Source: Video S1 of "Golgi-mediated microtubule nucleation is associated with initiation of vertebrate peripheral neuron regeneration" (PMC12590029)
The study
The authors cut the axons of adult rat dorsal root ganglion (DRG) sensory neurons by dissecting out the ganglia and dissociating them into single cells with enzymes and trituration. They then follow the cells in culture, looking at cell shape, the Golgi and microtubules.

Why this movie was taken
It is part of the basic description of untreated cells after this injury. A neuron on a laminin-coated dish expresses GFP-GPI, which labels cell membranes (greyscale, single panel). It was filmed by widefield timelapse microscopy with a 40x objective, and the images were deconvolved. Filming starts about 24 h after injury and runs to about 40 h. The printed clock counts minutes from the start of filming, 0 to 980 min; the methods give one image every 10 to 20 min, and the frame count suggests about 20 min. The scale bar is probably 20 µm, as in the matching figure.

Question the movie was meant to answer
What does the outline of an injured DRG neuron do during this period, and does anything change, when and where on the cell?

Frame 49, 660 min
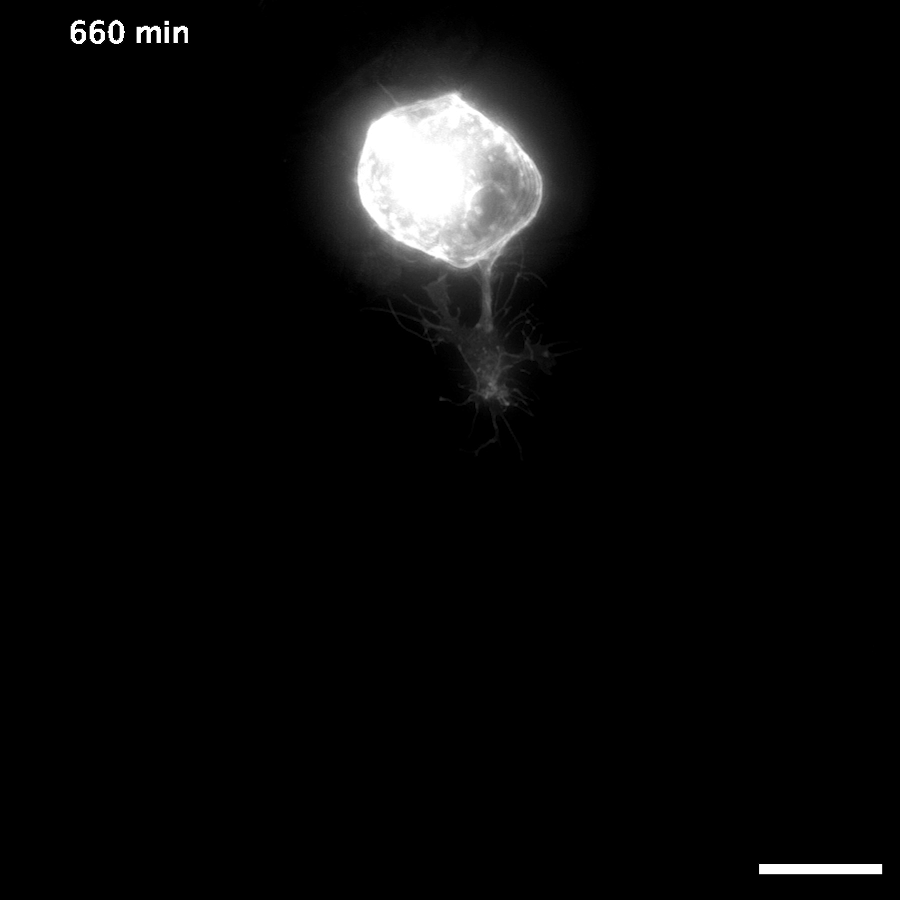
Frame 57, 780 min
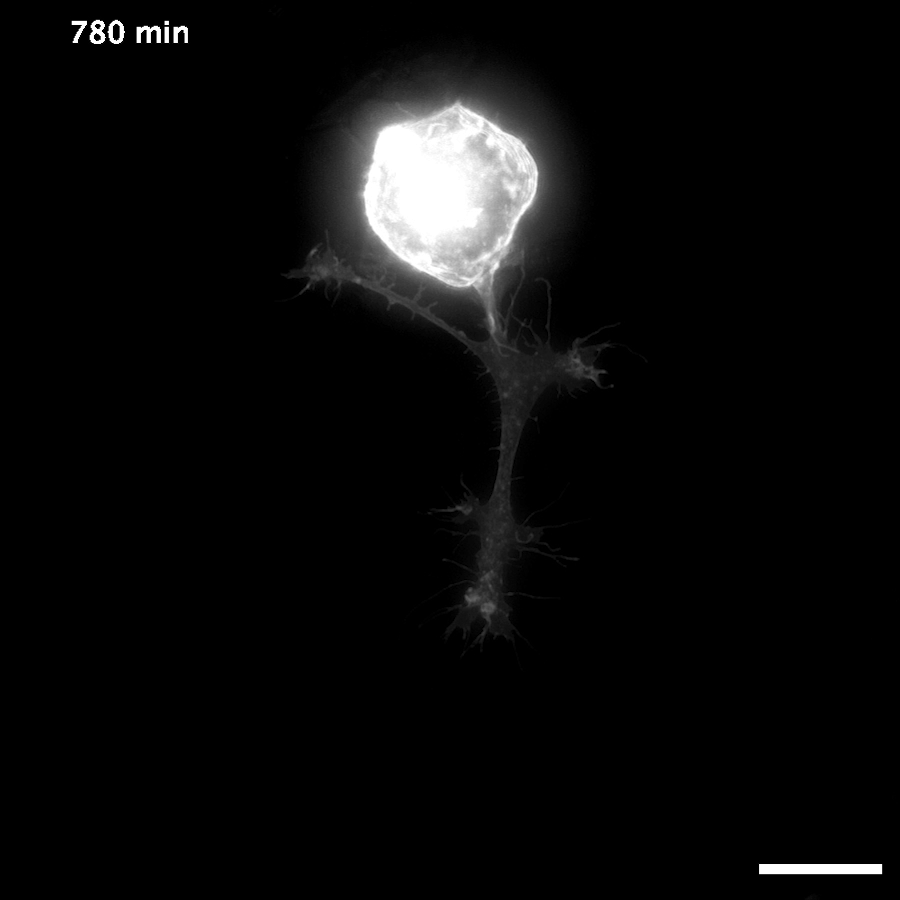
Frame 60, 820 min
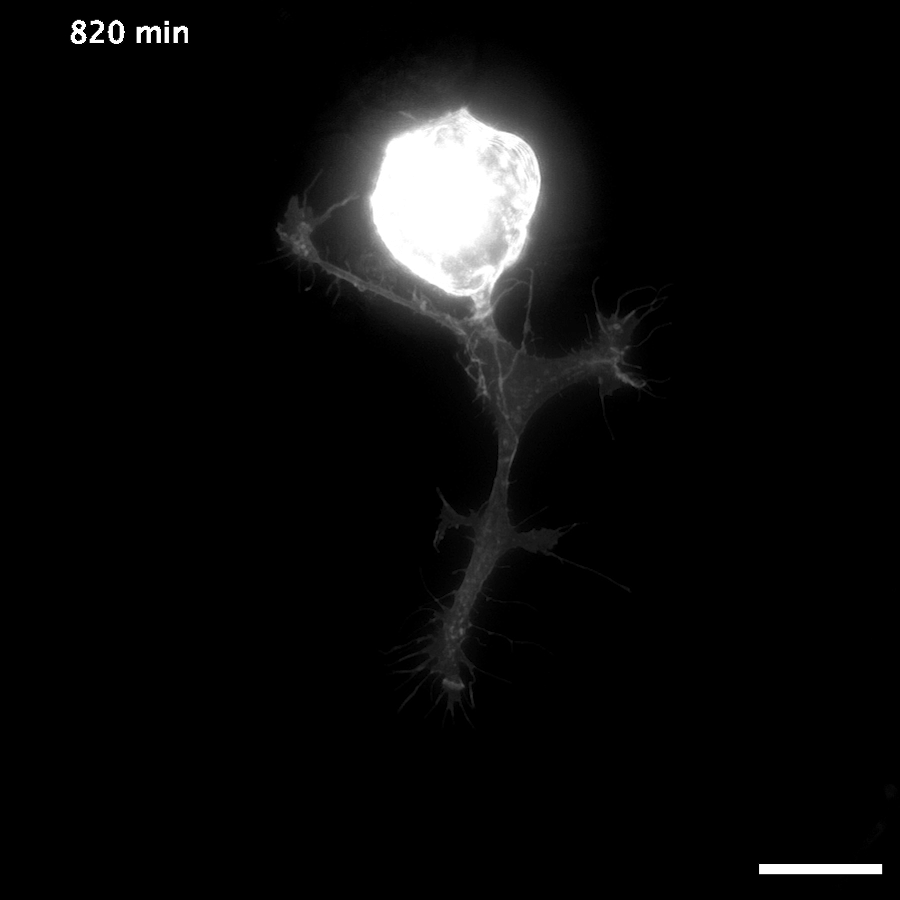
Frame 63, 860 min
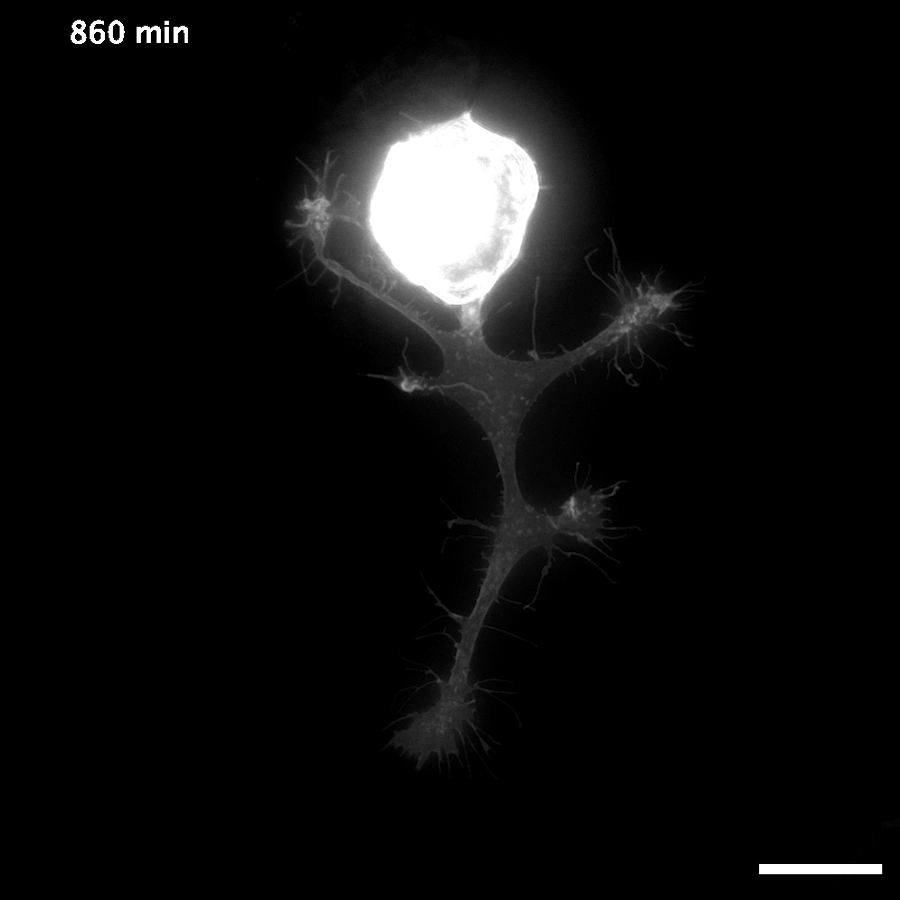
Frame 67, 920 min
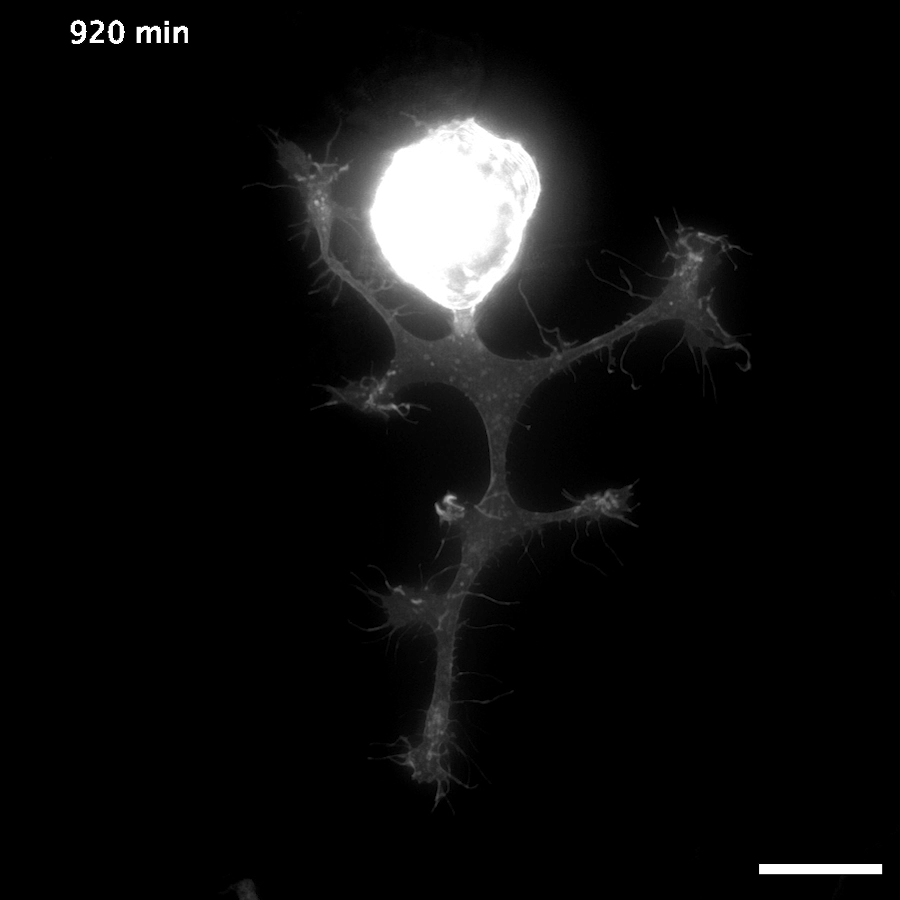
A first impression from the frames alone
Shaft sprouts reappear where the leading growth cone had spread or paused, at a similar distance behind the tip. Seen: the bud of 720 min lies close to where the cone paused and spread at 660 min; the opposed patches of 780-820 min lie near the compact cone of 740 min; the lamella of 900-920 min lies near the cone position of 780-800 min. Each appears roughly 20-27 µm behind the tip. Inference: paused cones may leave behind actin or microtubule organisation that later reactivates, or branching may occur at a preferred distance from the tip. Growth cone pausing is known to mark later branch points in other cultured neurons. Because the whole shaft was once growth cone, three sites are not proof.

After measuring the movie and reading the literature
Side branches form on former growth cone territory
In one regrowing rat sensory neuron, one of three examined side branches was a piece of the growing tip left behind and another sprouted later from a quiet stretch of fibre; they show no fixed distance behind the tip, and a link to places where the tip slowed is neither shown nor excluded.

The decisive test, branch position against growth cone dwell time in many cells, cannot be run here. On three sites in one cell it is inconclusive.

A sensory neuron cut from its axon sits rounded for hours, then sends out one broad growth cone that lays down a shaft. Side branches later form on it. The first reader proposed that they reappear where the cone paused, about 20-27 µm behind the tip.

The branches are real, but only one of three reappears. At site C the left edge shrinks from 5.2 µm at 800 min to 1.5 µm at 880, then spreads to 8.7 µm at 900 while the opposite side stays quiet. Site B never vanishes: the cone of 740 becomes a shoulder, opposed patches and then a branch, so a piece of cone was left behind. Site A is ambiguous, because the 720 bud and the 740 outgrowth lie up to 5 µm apart.

The fixed distance fails. Path lengths at the three sites run from 13 to 36 µm depending on the frame, and three omitted sprouts lie 45-59 µm back.

The pause link is undecided. Many frames are copies; over unique frames only 660 is a slowdown among the stops claimed. The sites do lie near the named cone positions, but every shaft point lies within 4 µm of some sampled cone centre. Dwell at the sites is above the random mean in every setting, which favours the first reader; p ranges from 0.04 to 0.33 with the choice of site, cone length and range. Against it, the slow cone at 840 leaves no branch by 980.

The best account is ordinary: a cone lobe left attached at one site, later sprouting at another. Control movie mmc7 also shows a broad cone dividing into branches. Sprouting released as the tip stalls after 880 could contribute to C. All mechanism is inference; only membrane shape was seen.

The paper shows this cell in Fig. 1A without analysing branch positions; Figs 4, 5, S1 and S4 add none. Figure and movie clocks seem to disagree about twofold, so minutes are uncertain.

Cone splitting and shaft precursors are catalogued in PMC8714070, the nearest paper opened. Branching from paused-cone territory is the title of Szebenyi 1998 (seen in a check, not opened). What is left is one delayed, one-sided sprout in one adult neuron. A real test needs many cells, short intervals and actin and microtubule labels.

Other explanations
1. Slow or spread cone leaves a branch-prone site (first reader). About 25%, raised after a check. For: dwell excess in the predicted direction; a real slowdown at 660 near A; Fig. 1A at 36 h shows several distal branches near where the tip stalled, though that hub may include C. Against: not significant in most settings; 740 and 780-800 not pauses; no sprout at the 840 slow region.
2. Preferred distance behind the tip. About 5%. Against: 13-59 µm.
3. Release of the shaft when the leading tip stalls. About 10%, late events only. For: C and left buds at 960-980 follow the slowing from 880. Against: A, B and the left branch at 820-840 arise while the tip advances.
4. Artefact. About 5%. The sprouts are resolved structures; copied frames can create false pauses, and sampling blurs identity at A.

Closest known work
Nearest paper opened: PMC8714070 (passages). Mouse hippocampal branches are classed as growth cone splitting, filopodial, lamellipodial or mixed. Same: the routes seen here. Differs: cell type; no pause-site test in the passages read. Left as new: only the sequence in one adult, freshly axotomised DRG neuron.
Nearest idea, not opened: Szebenyi et al. 1998, J Neurosci, 'Interstitial branches develop from active regions of the axon demarcated by the primary growth cone during pausing behaviors' (title read in the references of PMC5645936, opened). This is the first reader's proposal in cortical neurons.
PMC6762708 (Szebenyi 2001): tried, not in the open collection.
PMC3549987 (opened passages): zebrafish motor axons branch by cone bifurcation, then by distal collaterals; in vivo development.
PMC10987652 (opened): no match for pausing.

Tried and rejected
Rejected: equal tip-to-sprout distance; reappearance at B (continuous); pauses at 740 and 780-800. Not rejected: a dwell-time bias. My first test used only A at y 400 (p 0.20-0.30), the choice least favourable to the first reader; a check varied site, cone length and range and gave p 0.04-0.33. The test uses vertical position and interpolation between 20-min clock points. The kymograph recovers visible branches A, B and C. The cell body drifts about 7 µm downward; shaft sliding was not corrected. A check failed on an import; a check stopped before its last section, rerun as a check.

